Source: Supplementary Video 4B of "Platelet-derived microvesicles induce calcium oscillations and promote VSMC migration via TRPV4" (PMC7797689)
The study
The authors collect microvesicles released by collagen I-activated rat platelets (PMVs), add them to cultured vascular smooth muscle cells from rat thoracic aorta, and study cytoplasmic calcium and cell migration.

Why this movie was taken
It belongs to a set testing calcium channel blockers. By the text and the supplement list, this cell was preincubated for 20 min with GSK219 (GSK2193874, 0.1 mM), an antagonist of the membrane channel TRPV4; companion movies use nifedipine or DMSO solvent. The file covers before and after PMV addition; the frame of addition is not stated. Cells carry a FRET calcium biosensor (ECFP and YPet). Colour is the FRET/ECFP ratio: hot colours mean high and cold colours low cytoplasmic calcium; black is background. Single panel, one cell. The methods give 30 s between images; there are 90 frames, with no printed clock or scale bar.

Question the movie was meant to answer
How does cytoplasmic calcium behave over time and across the cell when PMVs are given in the presence of this antagonist?

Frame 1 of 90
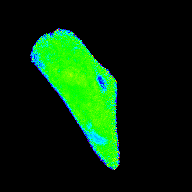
This vascular smooth muscle cell appears to be holding its cytoplasmic calcium at a steady resting level. The FRET/ECFP ratio is intermediate and fairly even through the cell body, with no hot focus or wave front, though one frame cannot exclude slow oscillation and the ratio is not calibrated to concentration.

In smooth muscle generally, pumps and exchangers keep cytosolic calcium near 100 nM against a far higher level outside. Calcium enters through voltage-gated L-type and TRP channels or leaves the sarcoplasmic reticulum through IP3 and ryanodine receptors, then drives contraction and, when patterned in space, migration. Platelet microvesicles could engage either route through their surface ligands or lipids. Here GSK2193874 should already be blocking TRPV4, so any response to the vesicles would have to rely on other channels, stores or incomplete block. This frame is presumably before addition.

The cell is elongated, with one broad rounded end and one tapered end, a shape suggestive of polarity, but its front cannot be assigned yet. The ratio is marginally higher mid-cell and lower in a few patches and along the broad end's margin. These may be real calcium differences or local organelle effects; the outermost rim is too thin and dim for its ratio to be trusted.

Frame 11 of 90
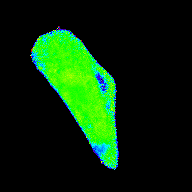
The smooth muscle cell keeps its cytoplasmic calcium at rest through these roughly five minutes. The ratio in the cell body stays at the same intermediate level, with no spike, wave or oscillation at this sampling, though transients shorter than 30 s could be missed. Entry, leak and extrusion therefore appear balanced with TRPV4 presumably blocked. Whether PMVs are present yet is unknown, so this cannot be read as a failed response.

The low-ratio patch near the tapered end lies closer to the tip within the first 30 s, drifts part of the way back over the next few minutes, then jumps toward the tip again in the last step, varying in depth. The patch on the opposite flank persists throughout. Free calcium normally spreads across such distances in seconds, so sharp-edged patches lasting minutes more likely reflect thin or sensor-poor cytoplasm, organelles that shift, or small focus changes than true calcium sinks; sustained local extrusion remains possible. The cell outline hardly changes, so neither contraction nor directed migration is evident.

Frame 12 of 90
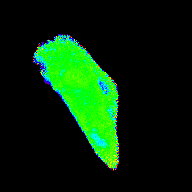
The smooth muscle cell pulls in its broad end while bulk cytoplasmic calcium does not rise. In one 30 s step the smooth margin there becomes lobed and notched and draws toward the cell centre by about 4-5% of cell length, while the tapered tip holds its place and the probable nucleus shifts slightly tipward, so this is not simply whole-cell drift. Local loss of adhesion with actomyosin retraction could produce it, as could a thin lamella lost from view after a focus or background change; one step cannot tell these apart or assign a front.

This step probably marks PMV addition. The frame is not stated, but the solvent companions (Videos 4C and 3C) and the nifedipine companion (4A) all step strongly upward in ratio at frames 11-12. Here the core instead slips slightly, with faint cooler flecks mid-cell, so the immediate large rise seen with solvent is missing with TRPV4 blocked. A trigger briefer than 30 s or confined to the thin, unreliable rim could still be missed.

The low-ratio patch near the tip has moved back toward the cell body, which favours shifting organelles or changes in thickness or focus over a fixed calcium sink.

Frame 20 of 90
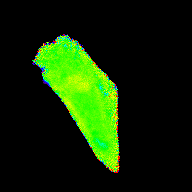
The smooth muscle cell's cytoplasmic calcium appears to edge upward late in this interval, after about three minutes at or just below its opening level. The FRET/ECFP ratio first lifts about a minute before the end, eases, then steps up again in the last frame, most clearly in the mid-cell oval, probably the nucleus, and along both long flanks. There is no travelling front or sharp focus. If the vesicles arrived at frame 12, this is a slow, small rise, unlike the immediate strong one in the solvent companion; entry through non-TRPV4 channels, store release or incomplete block could each explain it.

The rim climbs gradually over the whole interval and the low flank patch fills in at the same time. Because such weak-signal areas change with the body, a focus, illumination or background shift is an equally serious explanation.

The broad end keeps its lobed, notched margin, so the earlier reshaping was not a passing disturbance. The tip, broad end and probable nucleus all slide tipward by one to two percent of cell length, too little and too uniform to call contraction or migration.

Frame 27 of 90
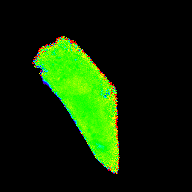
The smooth muscle cell holds the small calcium-sensor rise that began near frame 18. The ratio in the cell body dips briefly but does not return to its opening level. It stays slightly above it for these three and a half minutes, in the probable nucleus and in the cytoplasm on both sides. The step is small, about 3-4% of the display range, against more than 40% in the solvent companion 4C, though file scaling may differ. A modest elevation through non-TRPV4 channels, stores or incomplete block is possible; a lasting focus or background change could mimic it.

High ratios gather along the broad end and one long flank while the opposite flank reads lower, and this contrast strengthens and weakens between single frames, as slight misalignment of the two sensor channels would produce. Misalignment alone does not explain why both rims now read higher than at the start. The signal at a thin cell edge is easily distorted by background subtraction (PMC8418531), so edge entry is unproven. The low patch near the tip widens briefly and recovers.

The probable nucleus shows up clearly and has settled about 4% of cell length nearer the tip than before frame 12, perhaps following the retracted broad end. The cell keeps its length, with no clear contraction.

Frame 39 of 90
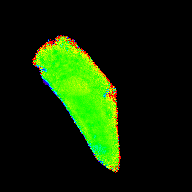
The smooth muscle cell keeps its cytoplasmic calcium signal slightly above its opening level over these six minutes. The ratio in the cell body forms a low plateau that flickers without wave, spike or further climb, so any extra entry or release is matched by extrusion. The probable nucleus rises with the cytoplasm, as a shared calcium change would make it, but so would a change in focus or background. The elevation remains a small fraction of the rise in the solvent companion 4C.

The rim of the broad end and one long flank reads higher still, while the opposite flank stays lower yet above where it began. Some calcium entry just beneath the membrane through unblocked channels is conceivable. Channel misalignment can account for the difference between flanks, and background error in thin cytoplasm for their common rise, so neither establishes entry. The flank patch that was mostly low now mixes extreme high and low values, further evidence of weak sensor signal rather than a calcium sink. The low patch near the tip broadens again, perhaps through organelle or thickness changes.

The notches along the broad end shallow and reappear, suggesting minor ruffling or a flickering mask edge. The cell neither shortens nor clearly advances.

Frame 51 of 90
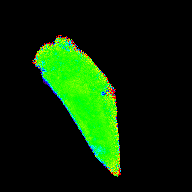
The smooth muscle cell's small calcium-sensor elevation ends here while its tapered end lengthens. The ratio in the cell body stays on the low plateau at first, drops across the whole cell for a single frame about three and a half minutes in, recovers only partly, and finishes back at its opening level. Faster extrusion or fading entry could end a modest rise. The one-frame dip also takes in the rim, so it is better explained by focus, illumination or background, and the same kinds of drift could underlie the slower decline.

The tip moves outward by about 3% of cell length, mostly in the second half, while the broad end and probable nucleus stay in place, so this is neither whole-cell drift nor contraction. Slow actin-driven protrusion or passive spreading could produce it. A front still cannot be assigned, because the cell body has not followed and a shifting mask edge could contribute at the thin tip.

The extension comes as the ratio falls, so it needs no new global calcium rise, though brief local signals could be missed. The high rim along the broad end and long flank fades and returns without a sharp front moving inward. The low patch near the tip deepens, then partly recovers.

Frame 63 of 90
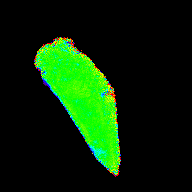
The smooth muscle cell draws in a small corner of its broad end while bulk cytoplasmic calcium stays near its opening level. The pointed lobe, most prominent in the first minute, withdraws in small steps over the next four minutes, leaving a rounder margin, while the shoulder where the broad end meets the long flank becomes more sharply notched. The tapered tip holds its place, so this is local retraction rather than whole-cell drift, and the earlier lengthening has paused. Adhesion turnover with actomyosin pulling, or ruffle collapse, could produce it. A retracting broad end and a previously extending tip would suit a tip-forward polarity, but the cell body has not advanced, so that is only a guess.

The ratio in the cell body keeps to its usual flicker, so no sustained global calcium rise accompanies the retraction. The rim beside the withdrawing lobe reads high and then weakens without spreading inward, so a local signal cannot be inferred from it. The low patch near the tip looks slightly fuller, within its earlier variation.

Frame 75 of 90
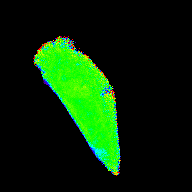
The smooth muscle cell holds its bulk cytoplasmic calcium at or slightly below its opening level over these six minutes and changes shape very little. The ratio in the cell body varies within its usual flicker, with no wave, spike or sustained climb at this sampling, so calcium entry, release and extrusion still appear balanced. The faint downward trend could be bleaching or background change rather than falling calcium. The probable nuclear region stays faintly high, and the low patch near the tip deepens only slightly.

The broad end and internal landmarks shift together by about one percent of cell length or less, toward the broad end, and the tip by less still. Such a small, nearly rigid shift looks more like stage drift than crawling, and it gives no support to the tip-forward polarity guessed earlier. The notch at the shoulder behind the broad end persists, and the withdrawn lobe does not clearly re-extend, so that retraction has probably paused.

The flank patch turns mostly low again without affecting neighbouring cytoplasm, as expected of weak sensor signal. If PMVs were added near frame 12, the cell has shown only a small, ended elevation, compatible with TRPV4 block, but this cell alone cannot show that the antagonist causes it.

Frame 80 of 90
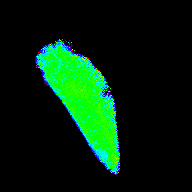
The smooth muscle cell shows no calcium rise. It holds near rest for about two minutes, then within one 30 s step its FRET/ECFP ratio drops around the periphery, most at the broad end and along the long flank whose rim had read high, while the mid-cell core falls only slightly. Lower calcium through reduced entry or faster extrusion is possible. However, the drop is greatest where cytoplasm is probably thin and the weak flank patch partly drops out, so a focus, background or illumination shift is more likely.

The broad end's margin pulls in and its corner breaks into isolated specks, while the tapered tip shortens only slightly. Rapid retraction could do this, but so could dim lamella falling below the mask threshold, so contraction cannot be claimed.

This abrupt step differs from that at frame 12, where the broad end was reshaped lastingly, and resembles the one-frame dip at frame 46. Companion movies place PMV addition near frame 12, so this is unlikely to be the delivery. Whether the drop persists will help separate these readings.

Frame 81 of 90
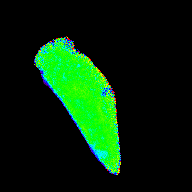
The smooth muscle cell's bulk calcium is still at rest, and the peripheral drop of the previous frame proves transient. Within 30 s the FRET/ECFP ratio recovers around the broad end and along the long flank, while the mid-cell core barely changes. A brief dip in calcium at the edge is possible, but free calcium should equilibrate with the core in seconds, and the weak flank patch fills in at the same moment. A one-frame change in focus, background or illumination is therefore the better explanation.

The broad end regains a fuller, rounder margin and its fragmented corner is continuous again, so the apparent pull-in was probably thin lamella lost below the mask threshold, not contraction. Some of the lobing I read as reshaping from frame 12 may have the same cause.

The long flank's rim reads high again without spreading inward, which fits channel misalignment better than local entry. The low patch near the tip persists through both steps. Nothing here marks PMV addition.

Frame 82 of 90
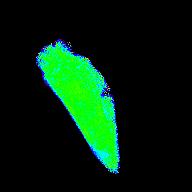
The smooth muscle cell's bulk calcium stays at rest while the peripheral drop of frame 80 returns within one 30 s step. The FRET/ECFP ratio falls around the broad end and along the long flank, whose rim turns from mostly high to mostly low, but the mid-cell core hardly changes. A rhythm of calcium entry and extrusion beneath the membrane is conceivable, yet free calcium should mix with the core in seconds. The weak flank patch drops out again, leaving a notch, so a shift in focus, background or channel registration acting on thin, sensor-poor cytoplasm is more likely.

The broad end's corner again breaks into specks and its margin pulls in, while the tip barely moves. Real retraction remains possible, but such loss, refilling and loss again in a minute better fits lamella crossing the mask threshold than contraction. The drop I treated as a one-frame change at frame 81 is in fact recurrent, so neither step is a secure marker of PMV addition.

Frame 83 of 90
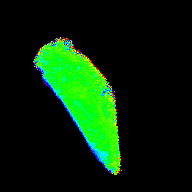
The smooth muscle cell's bulk calcium is still at rest, and the peripheral dip reverses again within one 30 s step. The FRET/ECFP ratio climbs around the broad end and along the long flank, where the rim turns mostly high, while the mid-cell core rises barely, if at all. The opposite flank stays low, with its low band if anything slightly wider. Calcium entry confined to one flank could look like this, but it should spread inward within seconds, and only a thin, speckled margin is high. Opposite errors on opposite edges suit channel misalignment better, with focus or background shifts probably adding to the alternation.

The broad end regains its rounded outline, its specks rejoin the cell and the flank notch fills in, while the tip moves out only slightly. Such rapid refilling again suggests thin lamella crossing the mask threshold rather than true protrusion. The low patch near the tip persists, now merging with the low flank rim. Neither a PMV response nor the moment of addition can be identified here.

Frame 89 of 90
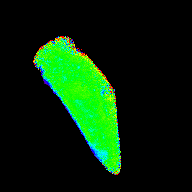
The smooth muscle cell shows no new calcium rise through these last three minutes. The FRET/ECFP ratio in its core, including the probable nuclear region, only flickers, with no wave, spike or sustained climb. It sits slightly below its opening level, as slow bleaching, background change or lower calcium could each produce. The strong peripheral dips of frames 80 and 82 do not return, so what I called recurrent was a short unstable spell, not an ongoing rhythm of calcium entry and extrusion. The long flank's high rim weakens and partly strengthens again without spreading inward, again favouring channel misalignment over local entry.

The broad end keeps its rounded margin and the tip holds its place, so neither contraction nor migration is evident. The low patch near the tip persists.

If PMVs arrived near frame 12, as the companion movies suggest, the cell answered at most with a delayed, small elevation between about frames 18 and 45, which has long since ended. The solvent companion 4C instead rises strongly at once. That contrast is compatible with TRPV4 carrying most of the PMV response, but one cell per condition cannot show that the antagonist caused it.

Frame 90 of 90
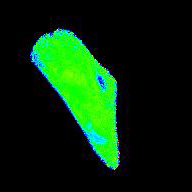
The smooth muscle cell shows no calcium response in this last step, because the image is almost certainly frame 1 placed again at the end of the file. The core ratio, the probable nucleus, the compact low flank patch, the low patch near the tip and the smooth broad margin all fall exactly where they were at the start, apart from heavier image compression.

Taken as a real step, the whole cell would have to jump several percent of its length toward the broad end, refill its retracted margin, erase the notched shoulder and lose the long flank's high rim, all in 30 s. Crawling, spreading and organelle movement are unlikely to do that, and refocusing with a stage shift would not restore every internal landmark.

Frame 89 is therefore the safer endpoint: calcium signal at or slightly below its opening level after one small elevation, with no clear contraction or migration. That remains compatible with TRPV4 carrying most of the PMV response, but a single cell, with the addition time inferred only from companion movies, does not prove it.

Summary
Vascular smooth muscle cells keep cytosolic calcium low by balancing channel entry and store release against pumps and exchangers; sustained or patterned rises can drive contraction and migration. This cell, preincubated with the TRPV4 antagonist, kept an even core FRET/ECFP ratio for 5 min (frames 1–11). The broad end then drew in by 4–5% of cell length in one step at 5.5 min (frame 12), probably PMV addition. The core ratio did not rise then. It lifted slightly from 8.5 min, held a low plateau to about 22 min (frames 18–45), and returned to its opening level by 25 min (frame 51). By 44 min (frame 89) it lay slightly below. No wave or spike appeared at 30 s sampling.

One-frame dips at 22.5, 39.5 and 40.5 min (frames 46, 80 and 82) hit the thin periphery hardest and reversed, largely or fully, within 30 s, so focus, background or channel registration probably caused them. The tip lengthened by about 3% at 19–25 min, and a broad-end corner withdrew at 25–31 min. No clear contraction or sustained migration followed. Frame 90 is almost certainly frame 1 repeated.

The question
The movie answers partly. The solvent companions (4C, 3C) and the nifedipine companion (4A) all step up at frames 11–12, so addition near frame 12 is likely here too. The solvent cell in 4C then gains more than 40% of the display range at once, saturating much of the cell. This cell shows no immediate rise and later only about 3–4%, spread over nucleus and cytoplasm. The second solvent cell (3C) rises by less than a tenth of the range, so the contrast depends on the comparison cell, and file scaling may differ.

A large, prompt response is therefore missing with the antagonist; a small, delayed one cannot be excluded or confirmed, since focus or background drift could mimic it. This is compatible with TRPV4 carrying most of the PMV response. It is not proof: there is one cell per movie, no stated addition time and no final ionophore check of sensor responsiveness. The stated 0.1 mM is about 2,000 times the roughly 50 nM at which the antagonist half-blocks TRPV4 calcium entry in a lung epithelial line (PMC5903668), so off-target effects are possible.

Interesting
First, the cell remodels its ends without a large calcium rise (frames 12, 39–63). By frame 27 the probable nucleus also sits about 4% of cell length nearer the tip than before frame 12. This could be Rho/Rac remodelling with nuclear repositioning after the broad end retracts, but stage or focus shifts could contribute. Confidence is low to moderate; test with fiducial beads, faster imaging, an actin label and ROCK inhibition.

Second, a low-ratio patch near the tip persists while varying in position, size and depth. It may be organelle-rich or thin cytoplasm rather than a calcium sink. Confidence is moderate that it is not a sink; test with mitochondrial and reticulum dyes, a volume marker and a calcium-insensitive sensor.

Third, the rim climbs on both long flanks after frame 12, far more on one, peaks around frames 33–39 and declines. The solvent and nifedipine rims also rise at addition, so entry beneath the membrane through unblocked channels is possible. Misalignment could explain the difference between flanks, and background error, a known source of edge artefacts in ratio images (PMC8418531), the common rise. Confidence in entry is low; test with registered channels, a membrane-targeted sensor and removal of external calcium.

